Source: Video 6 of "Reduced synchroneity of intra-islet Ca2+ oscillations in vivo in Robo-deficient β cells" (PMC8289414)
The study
The authors delete Robo1 and Robo2 only in β cells (Robo βKO), which was already known to disturb how the endocrine cell types are arranged in the islet. They use intravital multiphoton microscopy to record calcium in β cells of islets inside the intact pancreas of anaesthetised mice, and compare Robo βKO with control islets.

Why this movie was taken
It is one of several recordings of Robo βKO islets after glucose. Red is H2B-mCherry, a lineage tracer in β cell nuclei. Green is the calcium sensor GCaMP6s (brighter when calcium rises), delivered by an AAV8 virus with an insulin promoter; expression is mosaic, so not every β cell carries it. Glucose was injected intraperitoneally, and recording began once blood glucose was above 200 mg/dL. Z-stacks of eight slices 8 µm apart were taken at about 0.1 Hz for 10 min; how the slices are displayed is not stated. Single panel; clock in min:s; scale bar 100 µm.

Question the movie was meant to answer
How does calcium change over time in the β cells of this islet under raised glucose, and how does the timing compare between different parts of the islet?

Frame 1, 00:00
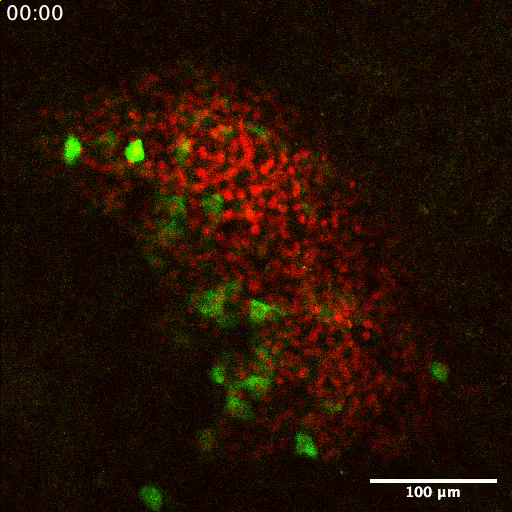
The system is a mouse islet inside a living, perfused pancreas, where β cells match insulin release to blood glucose. Known physiology: glucose metabolism raises ATP, KATP channels close, the membrane depolarises, and calcium enters through voltage-gated channels to drive insulin exocytosis. Connexin36 gap junctions pass current between neighbouring β cells, so calcium in a normal islet tends to oscillate nearly in phase. Losing Robo1 and Robo2 disturbs how endocrine cells are arranged, which could reduce β-to-β contact; the recording tests whether distant regions still rise and fall together.

H2B-mCherry nuclei pack an elongated islet about 340 µm long, so β cells are abundant. Dark gaps among them could hold vessels or non-β cells. GCaMP6s is visible in only a minority, mostly clusters along one flank plus scattered single cells; the rest may lack the sensor or carry it at low calcium. Several cells show sensor around a dimmer centre, as expected for a cytosolic probe largely excluded from the nucleus. Two cells near one pole are far brighter and filled throughout, perhaps from high calcium, heavy expression or poor health. Glucose is already above 200 mg/dL, so the cells are probably stimulated, but one frame cannot separate calcium from sensor amount; only changes within each cell will.

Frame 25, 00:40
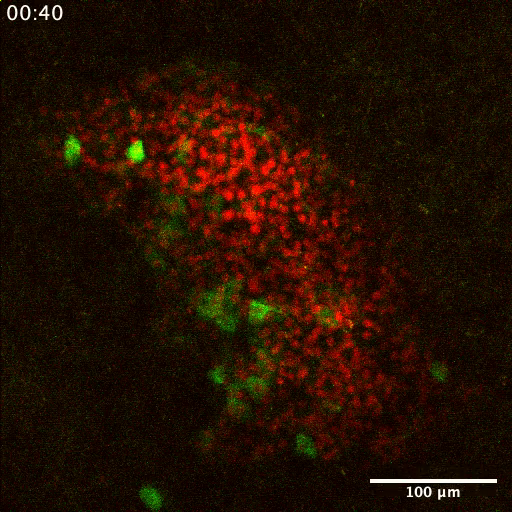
Calcium in sensor-bearing β cells is low and still sinking through the first 30 s, probably the tail of a burst that ended before recording began, with pumps clearing the remaining cytosolic calcium. GCaMP6s fades gradually, by roughly a third to a half, in the upper-flank cluster, where one cell nearly disappears into the background, in the lower cluster and in the scattered cells near the opposite pole. No cell drops abruptly from a plateau, as it would if bursting had stopped in view. Distant regions sink in parallel, but a shared slow decline does not establish coupling.

The mid-flank cluster diverges by 00:40: its lower part brightens as the polar cells stay dim, and a cell deeper in the islet also becomes clearer. These cells may be starting their next rise early. H2B-mCherry nuclei do not dim in parallel, which argues against general signal loss. The outermost very bright cell has dimmed to reveal a darker centre, so its earlier filled look is weaker evidence of poor health.

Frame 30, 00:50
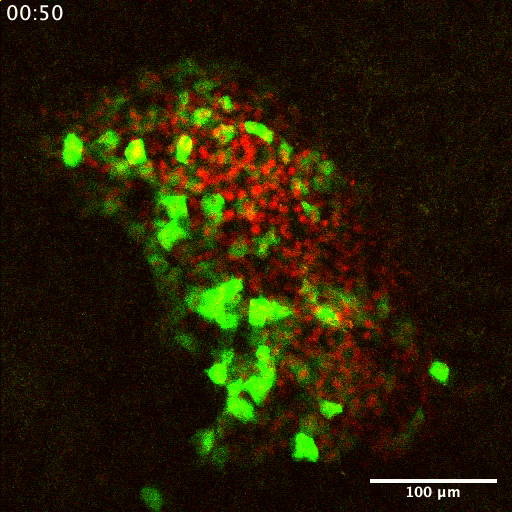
Β cells throughout the islet fire together: calcium surges within one 10 s sampling step, from the pole with the two bright cells, along the flank clusters, to the scattered cells near the opposite pole. Probably many cells depolarised nearly at once and opened voltage-gated channels. Residual gap-junction coupling is a likely cause. In pancreas slices calcium waves travel at about 80-90 µm per second (PMC3554663), fast enough to cross this islet in about 4 s, so a wave could hide between samples; shared neural input is an alternative. So disturbed architecture has not, at this rise, split this Robo βKO islet into independent regions.

The isolated GCaMP6s-bearing cell outside the islet changes little, and H2B-mCherry nuclei do not brighten in parallel, which argues against a global gain change. Many cells that were invisible at low calcium now report, so the sensor reaches far more of the islet than the resting signal showed. The mid-flank brightening by 00:40 may have been a slight lead rather than a separate rhythm. The outermost polar cell fills in again, supporting calcium rather than poor health.

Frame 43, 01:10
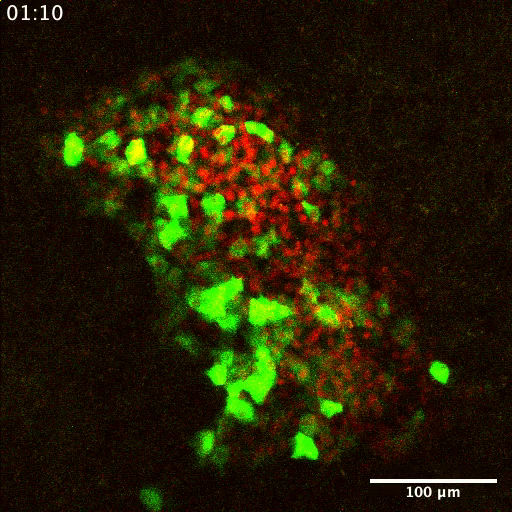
Β cells across the islet are still in the active phase, but the half around the upper pole interrupts it. Calcium in the upper-flank cells, most upper-pole cells and the deep cells beside them falls back at 01:00 and returns at 01:10, while the mid-flank and lower clusters hold. Probably these cells briefly repolarised together and fired again, with calcium entry alternating with clearance. Many dip by about a tenth to a third, so this is a regional event involving dozens of cells rather than one cluster. At the same moment small cells beside and beyond the lower cluster are still climbing. Nearby H2B-mCherry nuclei keep their pattern and brightness, which makes refocusing a less likely cause.

Many upper-pole cells are brighter at 01:10 than at 00:50, so the second firing recruits them more fully. The two halves of the islet therefore share a rise yet differ in how steadily they sustain it, as weak coupling between them might allow. However, the brightest cells look saturated, so a shallow dip there could be hidden, and 10 s sampling barely resolves pulses this fast. One dip does not establish separate rhythms.

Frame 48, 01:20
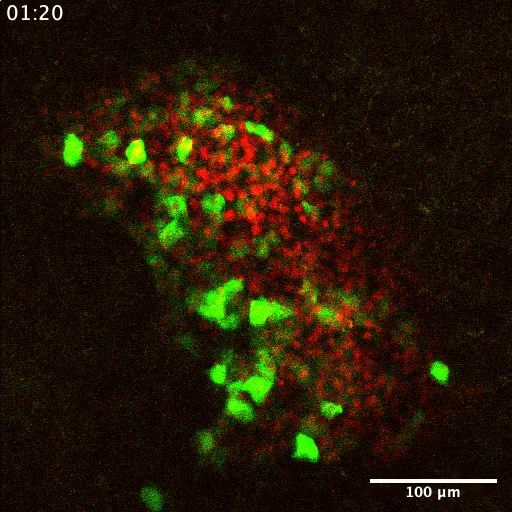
Β cells throughout the islet now leave the active phase together: within one sampling step calcium falls in the upper-pole cells, the upper-flank cluster, parts of the mid-flank and lower clusters, and the dimmer cells toward the opposite pole. Bursting has probably stopped nearly at once across connected cells, so voltage-gated entry ceases while pumps and the sensor's own slow decay set the fall. H2B-mCherry nuclei hold their pattern and brightness, and the sensor-bearing cell lying apart from the islet barely changes, so focus or gain loss is unlikely.

The fall is uneven. The upper-flank cells dim enough to show darker centres, and the upper arm of the lower cluster fades, while mid-flank cores and a few polar cells stay bright. They may repolarise later, or saturation may hide their decline. A shared rise and now a shared fall, about 30 s apart, favour coordination across this islet, with the 01:00 dip a local interruption. Shared input remains possible.

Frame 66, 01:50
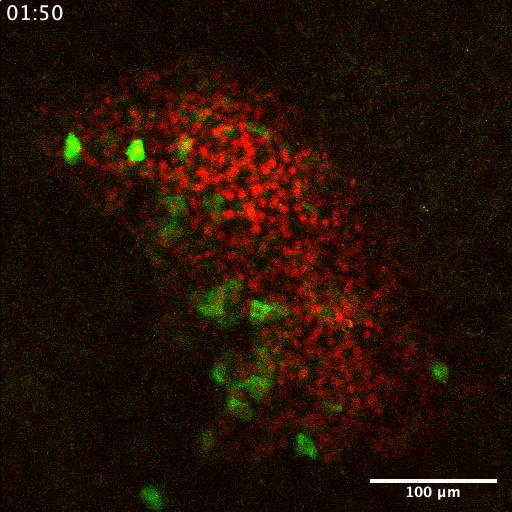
Β cells across the islet settle toward low calcium, as expected in a silent phase, when pumps clear what entered during the burst. GCaMP6s drops most clearly by 01:30, then fades more gradually to 01:50, in the upper-flank, mid-flank and lower clusters and in the scattered cells near the opposite pole. Some signal is still being lost at 01:50, so clearance is not yet finished. GCaMP6s decays within seconds, so the long tail probably reflects slow calcium clearance, perhaps with calcium leaking from the ER, as known in other β cells.

The mid-flank cores that stayed bright at 01:20 now fall too and show mottled, darker interiors, so they share the shutdown; saturation probably hid its start. The deeper mid-flank cell retains more signal than its neighbours. Only two polar cells remain very bright, through heavy expression, saturation or sustained calcium, while a third nearby dims strongly. H2B-mCherry nuclei and the sensor-bearing cell outside the islet hold steady, arguing against bleaching or focus loss. Distant regions thus fall silent together, supporting preserved coordination in this cycle.

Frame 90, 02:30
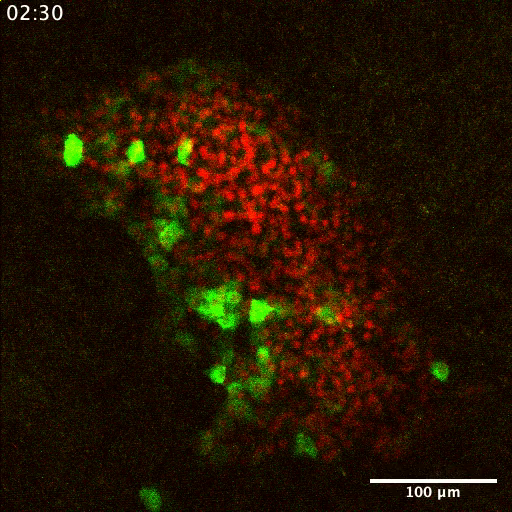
Β cells fade through a silent phase until 02:20, then begin a second rise that is caught partway: mean calcium in the sensor-bearing cells has climbed about a third of the way by 02:30. GCaMP6s surges first in the outermost polar cell and another polar cell, the mid-flank cluster, its deeper neighbour, one upper-flank cell and the upper part of the lower cluster, probably as these cells depolarise and open voltage-gated channels. They lie mainly along one flank of the islet. H2B-mCherry nuclei do not brighten in parallel.

Most upper-pole cells, the other upper-flank cells, the lower end of the lower cluster and a cell near the opposite pole remain dim. They may lag behind a travelling wave or be weakly coupled; slices acquired at different moments could also create a small delay. A bright cell at the far edge near the opposite pole is already rising, so a lag there is not simply set by distance. The outermost polar cell dims and surges, confirming that it cycles, whereas its bright neighbour barely responds, perhaps because of sustained calcium or sensor saturation.

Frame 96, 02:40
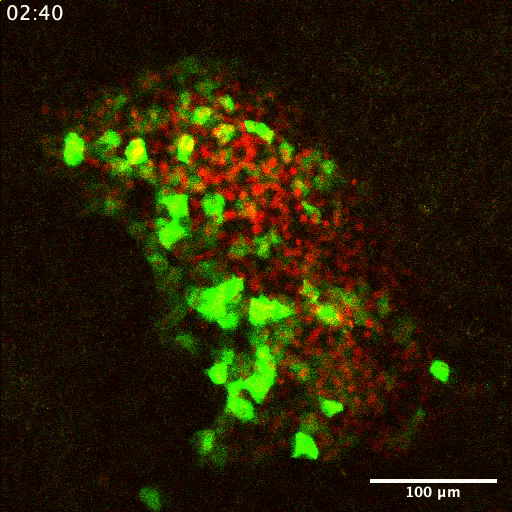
Β cells across the islet make their main synchronous rise now, as calcium surges in both flank clusters, the upper pole, deep cells and the cells near the opposite pole within one 10 s step. Probably depolarisation spread through gap junctions and opened voltage-gated channels nearly at once. The lower end of the lower cluster, the upper-pole cells and the opposite-pole cells that were dim at 02:30 now fill with GCaMP6s signal, so they lagged rather than failed. The main surge comes about 110 s after that at 00:50.

The mid-flank cells were already bright at 02:30, as some were beginning to be at 00:40, which hints that this region is among the first in each cycle, though high expression could also make a small rise visible sooner. The outermost polar cell and the upper part of the lower cluster rose with them, so the early cells form a strip along one flank rather than a single spot. The sensor-bearing cell outside the islet stays steady and H2B-mCherry nuclei do not brighten overall, arguing against a gain change. A second shared rise strengthens the case for coordination, though shared input remains possible and sampling cannot resolve wave direction.

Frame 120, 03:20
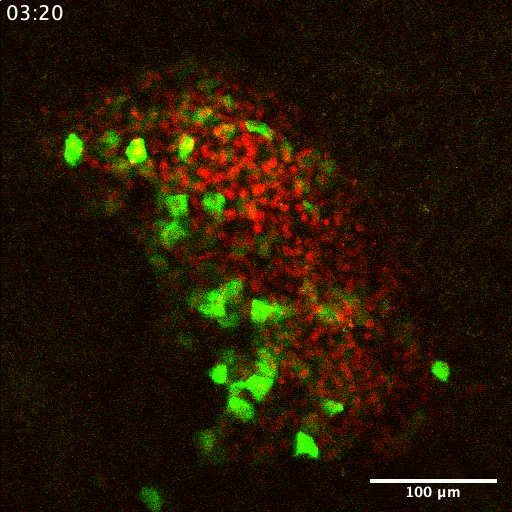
Β cells across the islet hold a second active phase for about 30-40 s, then shut down, probably as bursting stops, voltage-gated calcium entry ceases and pumps take over. The upper-flank and upper-pole cells stay high through 03:00 with no repeat of the 01:00 dip. This time the interruption falls at the other end: cells in and beyond the lower end of the lower cluster lose up to about a quarter of their GCaMP6s signal at 03:00 and recover at 03:10. Probably they briefly repolarised and fired once more.

That extra firing makes the shutdown uneven. The upper-pole cells, the upper-flank cells and the margins of the mid-flank cluster already fade by 03:10, just as the lower end brightens again; by 03:20 the upper arm of the lower cluster, its end and the dimmer cells toward the opposite pole have fallen, while its core is still filled. So the late stop there reflects a local extra pulse rather than a passing wave, although saturation could also hide an early fall in the core. H2B-mCherry nuclei do not dim, arguing against signal loss. The islet ends its active phase within about 10-20 s, which supports preserved coordination, but its two ends can pulse separately within a shared burst.

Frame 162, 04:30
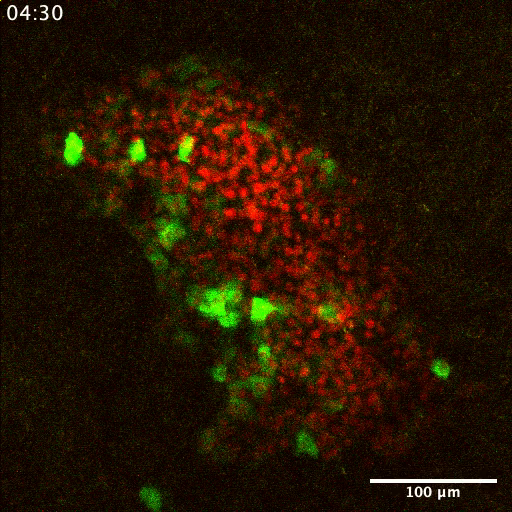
Β cells finish clearing calcium and sit mostly silent until 04:10, then enter a third rise that is caught partway. The mid-flank cells dim clearly by 03:30, while the core of the lower cluster and the brightest opposite-pole cell fall mainly by 03:50. The silence has one exception: a small, thin cell between the upper pole and the upper flank lights up alone at 03:40-03:50 and is dark again by 04:00. It was dark during the earlier shared bursts, so it is either uncoupled from the islet or not a typical β cell.

The outermost polar cell starts the new rise, brightening at 04:20 while the other cells are still low. By 04:30 it is joined by a second polar cell, the mid-flank cluster including its lower margin, a deeper cell, one upper-flank cell and the upper arm of the lower cluster. The rest of the lower cluster, most upper-pole cells and two other upper-flank cells stay dim. They probably follow an earlier-firing strip along this flank through gap junctions. Two cells on the opposite edge have also half risen, so the spread is not simply radial; slice timing could contribute. The steady sensor-bearing cell outside the islet and the unchanged H2B-mCherry nuclei argue against a gain change. The roughly 110-120 s spacing repeats, supporting coordination with regional delays.

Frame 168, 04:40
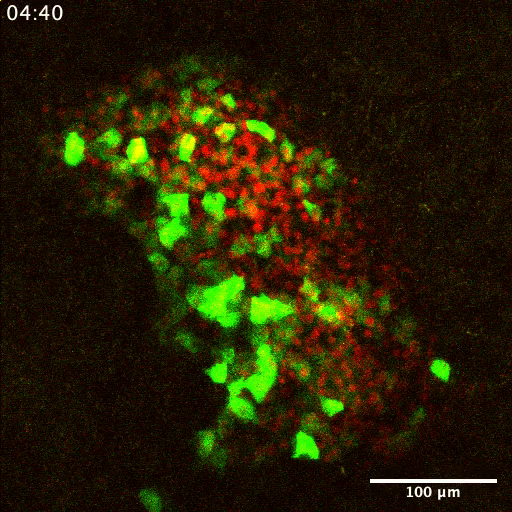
Β cells across the islet complete the third rise within one 10 s step. Calcium surges in the cells that were still dim at 04:30: most of the lower cluster, the upper-flank cells, many upper-pole cells, and those near the opposite pole. Probably depolarisation spread through gap junctions and opened voltage-gated channels along its path. The lower cluster therefore lags again but does not fail.

The mid-flank cluster, partly bright at 04:30, fills further, so it was probably caught early in its own rise. This is the third cycle in which it is among the first, but the outermost polar cell had brightened before it at 04:20. The order at 04:30 closely repeats that at 02:30, cell by cell, which fits a group of more excitable cells along one flank rather than a random start. High expression could still make a small initial rise visible sooner in some of them. The elongated cell at the upper far edge, barely risen at 04:30, surges only now.

The sensor-bearing cell outside the islet and the H2B-mCherry nuclei argue against a gain change. Main surges at 00:50, 02:40 and 04:40 give intervals of about 110 and 120 s, indistinguishable at this sampling, and support a shared rhythm with short regional delays.

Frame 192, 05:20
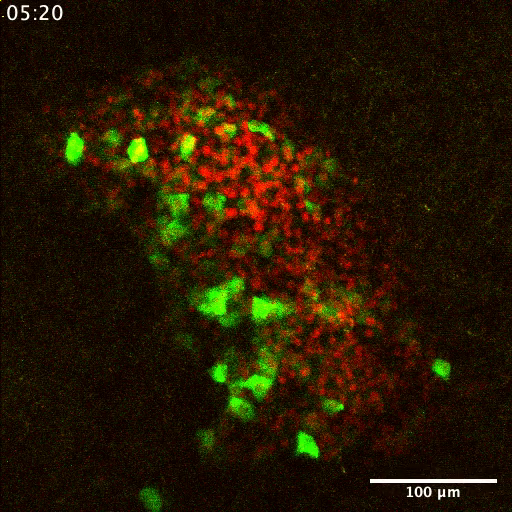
Β cells across the islet hold the third active phase through 05:00, then leave it together. Bursting probably stops nearly at once in coupled cells, so voltage-gated entry ends and pumps lower calcium. GCaMP6s begins to fall by 05:10 in the upper-flank cells, the lower margin of the mid-flank cluster, the deep cells beside it and the upper arm of the lower cluster. By 05:20 all are much dimmer, as are the upper far-edge cell and those near the opposite pole. Mid-flank cores and two polar cells stay bright, so saturation may hide part of their decline.

The end of the lower cluster does not lag this shutdown: small cells beside and beyond it have already lost about half their signal by 05:10, ahead of the upper flank, although they were among the last to rise. They seem to run a shorter active phase, perhaps because they are less excitable or weakly coupled to the earlier cells. The thin cell that fired alone at 03:40-03:50 shows again at 05:00 for one sample, out of step with the burst around it. The sensor-bearing cell outside the islet and the H2B-mCherry nuclei hold steady, arguing against signal loss. A third active phase, about 30-40 s long in most cells, supports a shared rhythm.

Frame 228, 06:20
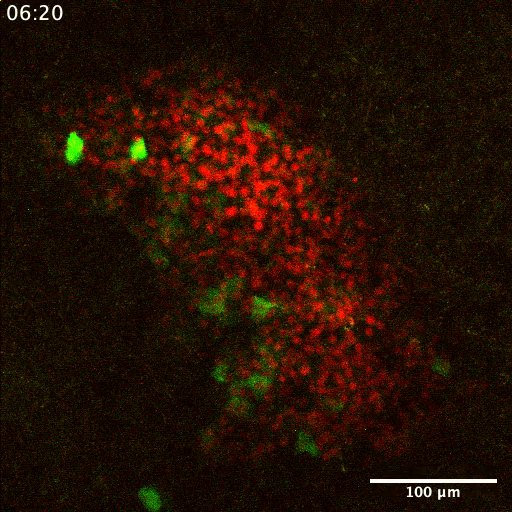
Β cells across the islet settle into a third silent phase, as pumps probably clear the calcium left from the last burst. GCaMP6s falls fastest by 05:30-05:40, then more gradually until about 06:00, in the upper-flank, mid-flank and lower clusters and in cells near the opposite pole. The mid-flank cores lose their signal along with the lower cluster, so their brightness at 05:20 was not a sustained active state. H2B-mCherry nuclei and the sensor-bearing cell outside the islet hold steady, arguing against bleaching or focus loss.

The silence is broken by a local burst. At 06:10 a group of neighbouring cells around the upper pole brightens together, most strongly the elongated cell at the upper far edge and more weakly several cells beside it, over about 100 µm; all fade by 06:20. Coupling probably carried the activity among these neighbours, but it did not recruit the flank clusters or the opposite pole. It is a single sample, yet many adjacent cells changing together make noise unlikely. The outermost polar cell takes no part, dimming until 06:10, then surges at 06:20 while the mid-flank cluster stays low. If the next shared rise follows, near 06:30 at the earlier spacing, this polar cell will have started first, as it did at 04:20.

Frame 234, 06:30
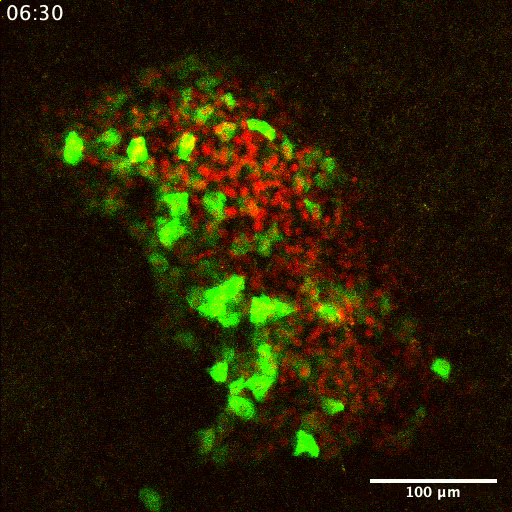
Β cells throughout the islet fire a fourth time, and calcium surges within one 10 s step in both poles, the far edge and all the flank clusters. Gap-junction coupling probably let depolarisation spread over more than 300 µm between samples, opening voltage-gated channels along the way. The rise comes about 110 s after the one at 04:40, so the rhythm holds.

The outermost polar cell was already bright at 06:20, while the mid-flank cluster was still low. That cluster now fills together with most other regions, so its lead is not visible in every cycle; it may simply have fallen between samples. The polar cell may have started this rise, though a single cell could also have fired on its own. The cell beyond the lower cluster, the deep cell beside the upper flank and some of the upper-pole cells that fired at 06:10 are dimmer than on earlier plateaus, so they are probably still rising, and a short lag persists.

The sensor-bearing cell outside the islet is unchanged and H2B-mCherry nuclei do not brighten, which argues against a gain change. Four shared rises favour preserved coordination in this islet.

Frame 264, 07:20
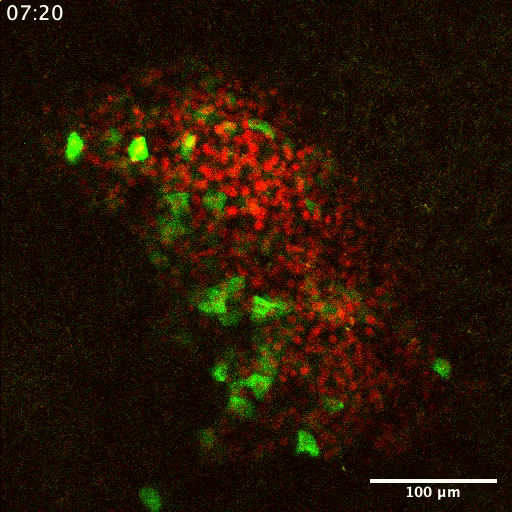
Β cells across the islet sustain a fourth active phase, then shut down together, probably as bursting ends, voltage-gated entry stops and pumps lower calcium. GCaMP6s still climbs after 06:30 in the upper arm and lower end of the lower cluster, in the cell beyond that cluster, in a deep cell beside the upper flank and in several upper-pole cells, peaking at 06:40-06:50. These regions therefore trail the mid-flank slightly.

The fall starts by 07:00 in all regions and continues gradually to 07:20, when flank cells show mottled, darker interiors. It is not uniform: the small cells beside and beyond the lower cluster have already lost more than half their signal at 07:00, when the upper flank has barely begun, as also happened at 05:10. These late starters again stop first, so their active phase is shorter by about 10 s. The two brightest polar cells stay bright, including the outermost that rose early at 06:20, through saturation or prolonged calcium. H2B-mCherry nuclei and the sensor-bearing cell outside the islet hold steady, arguing against signal loss. A fourth burst of similar length further supports coordination.

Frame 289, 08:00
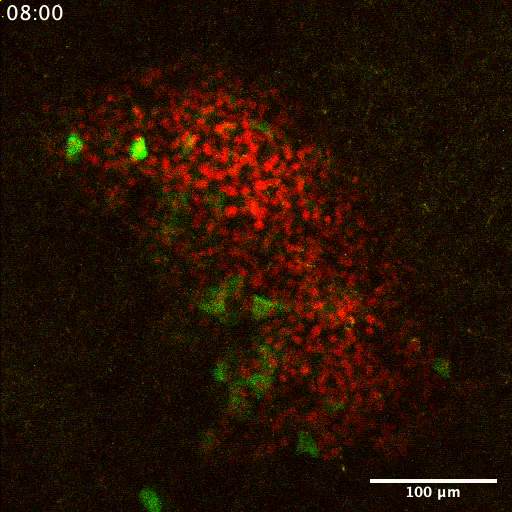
Β cells across the islet finish clearing calcium from the fourth burst and enter a shared silent phase, probably with KATP current holding the membrane repolarised while pumps move calcium out of the cytosol and back into the ER. GCaMP6s keeps dropping to 07:30-07:40 in the upper-flank, mid-flank and lower clusters, the far-edge cell and those near the opposite pole, then fades slowly to 08:00.

No region fires alone here, unlike the upper-pole group at 06:10. The outermost polar cell dims steadily, so its brightness at 07:20 was prolonged calcium or saturation rather than a fixed state; its neighbour still stays bright. The sensor-bearing cell outside the islet and the H2B-mCherry nuclei hold steady, arguing against bleaching. Distant regions again fall silent together, supporting coordination; the earlier spacing predicts the next rise near 08:20-08:30.

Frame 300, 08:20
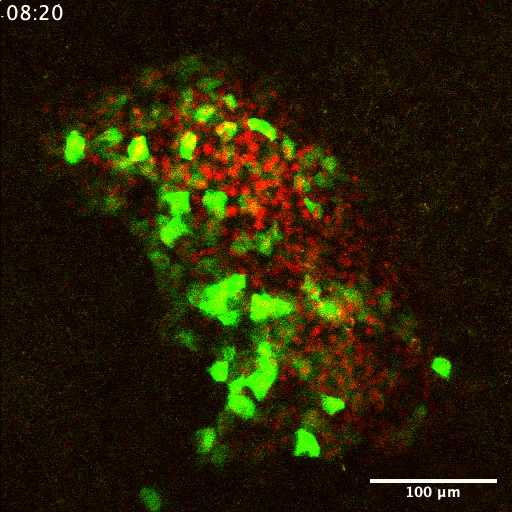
Β cells across the islet fire a fifth time, at the predicted moment. Main surges at 00:50, 02:40, 04:40, 06:30 and 08:20 give intervals of about 110-120 s, a steady slow rhythm, probably set by metabolic cycles acting on KATP channels.

This rise is caught partway. By 08:10 the mid-flank cluster, its deeper neighbour and two polar cells are already bright; the upper-flank cells, lower cluster and opposite-pole cells are rising but partly filled. The elongated cell at the upper far edge, most upper-pole cells and the deep cell beside the upper flank are still low, then surge by 08:20. This order closely repeats those at 02:30 and 04:30: the same flank and polar cells come first, and the same upper-pole, deep and lower-end cells follow. Early cells therefore seem to be a recurring group strung along one flank, including an outlying polar cell, rather than a new site each time; high expression could exaggerate their leads.

The steady sensor-bearing cell outside the islet argues against a gain change. Five shared rises, with delays of about one sample, support coordination through residual gap-junction coupling, though shared input is not excluded.

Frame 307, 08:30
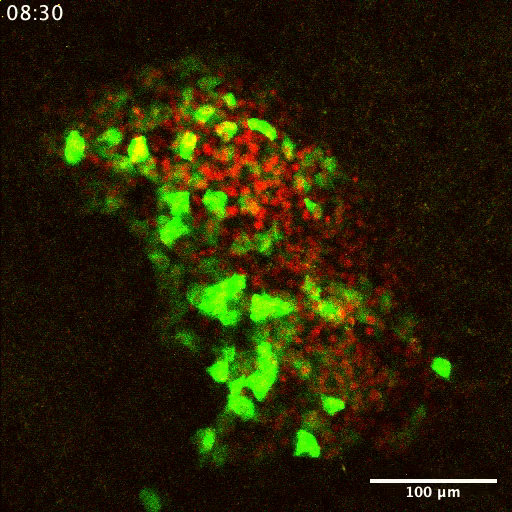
Β cells across the islet hold the fifth active phase, with calcium entry probably balancing clearance while the coupled cells keep bursting. GCaMP6s stays high in the upper-flank, mid-flank and lower clusters, the far-edge cell and the opposite-pole cells, and no region drops out as the upper-flank cells did at 01:00.

A few cells are still climbing. The small cell at the upper margin of the lower cluster and the cell beyond that cluster's end brighten slightly, as do a dim flank cell between the upper and mid-flank clusters and a couple of upper-pole cells. The lower cluster's margins also peaked late in the fourth burst, so a short lag there recurs, but small late rises near the upper pole mean it is not unique to that end. Saturation could hide similar changes in the brightest cells. The sensor-bearing cell outside the islet stays steady, which argues against a gain change. Distant regions sharing the plateau again fits coordination.

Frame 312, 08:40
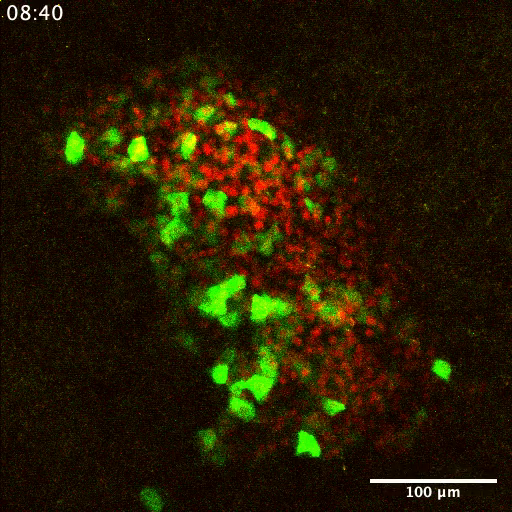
Β cells throughout the islet begin leaving the fifth active phase together, probably as metabolic recovery of KATP current, helped by calcium-activated potassium channels, repolarises the coupled network and voltage-gated entry stops. Within one sample GCaMP6s falls in the upper-flank cells, the margins of the mid-flank cluster, the upper arm of the lower cluster, the deep cells and the dimmer upper-pole cells. Mid-flank cores, the brightest polar cells and the rest of the lower cluster stay bright, by saturation or later shutdown.

The cells beside and beyond the lower cluster's end, still climbing at 08:30, have already lost about half their signal, ahead of the upper flank. These late starters again get the shortest burst, about 25 s against 35-40 s in the upper flank. The dim flank cell falls early too, but it was half risen at 08:10, so an early start does not guarantee a late stop. The timing of the stop thus depends on the region as well as on a shared signal. Steady H2B-mCherry nuclei and the little-changed sensor-bearing cell outside the islet argue against signal loss. The whole islet still ends its active phase within about 20 s, supporting preserved coordination.

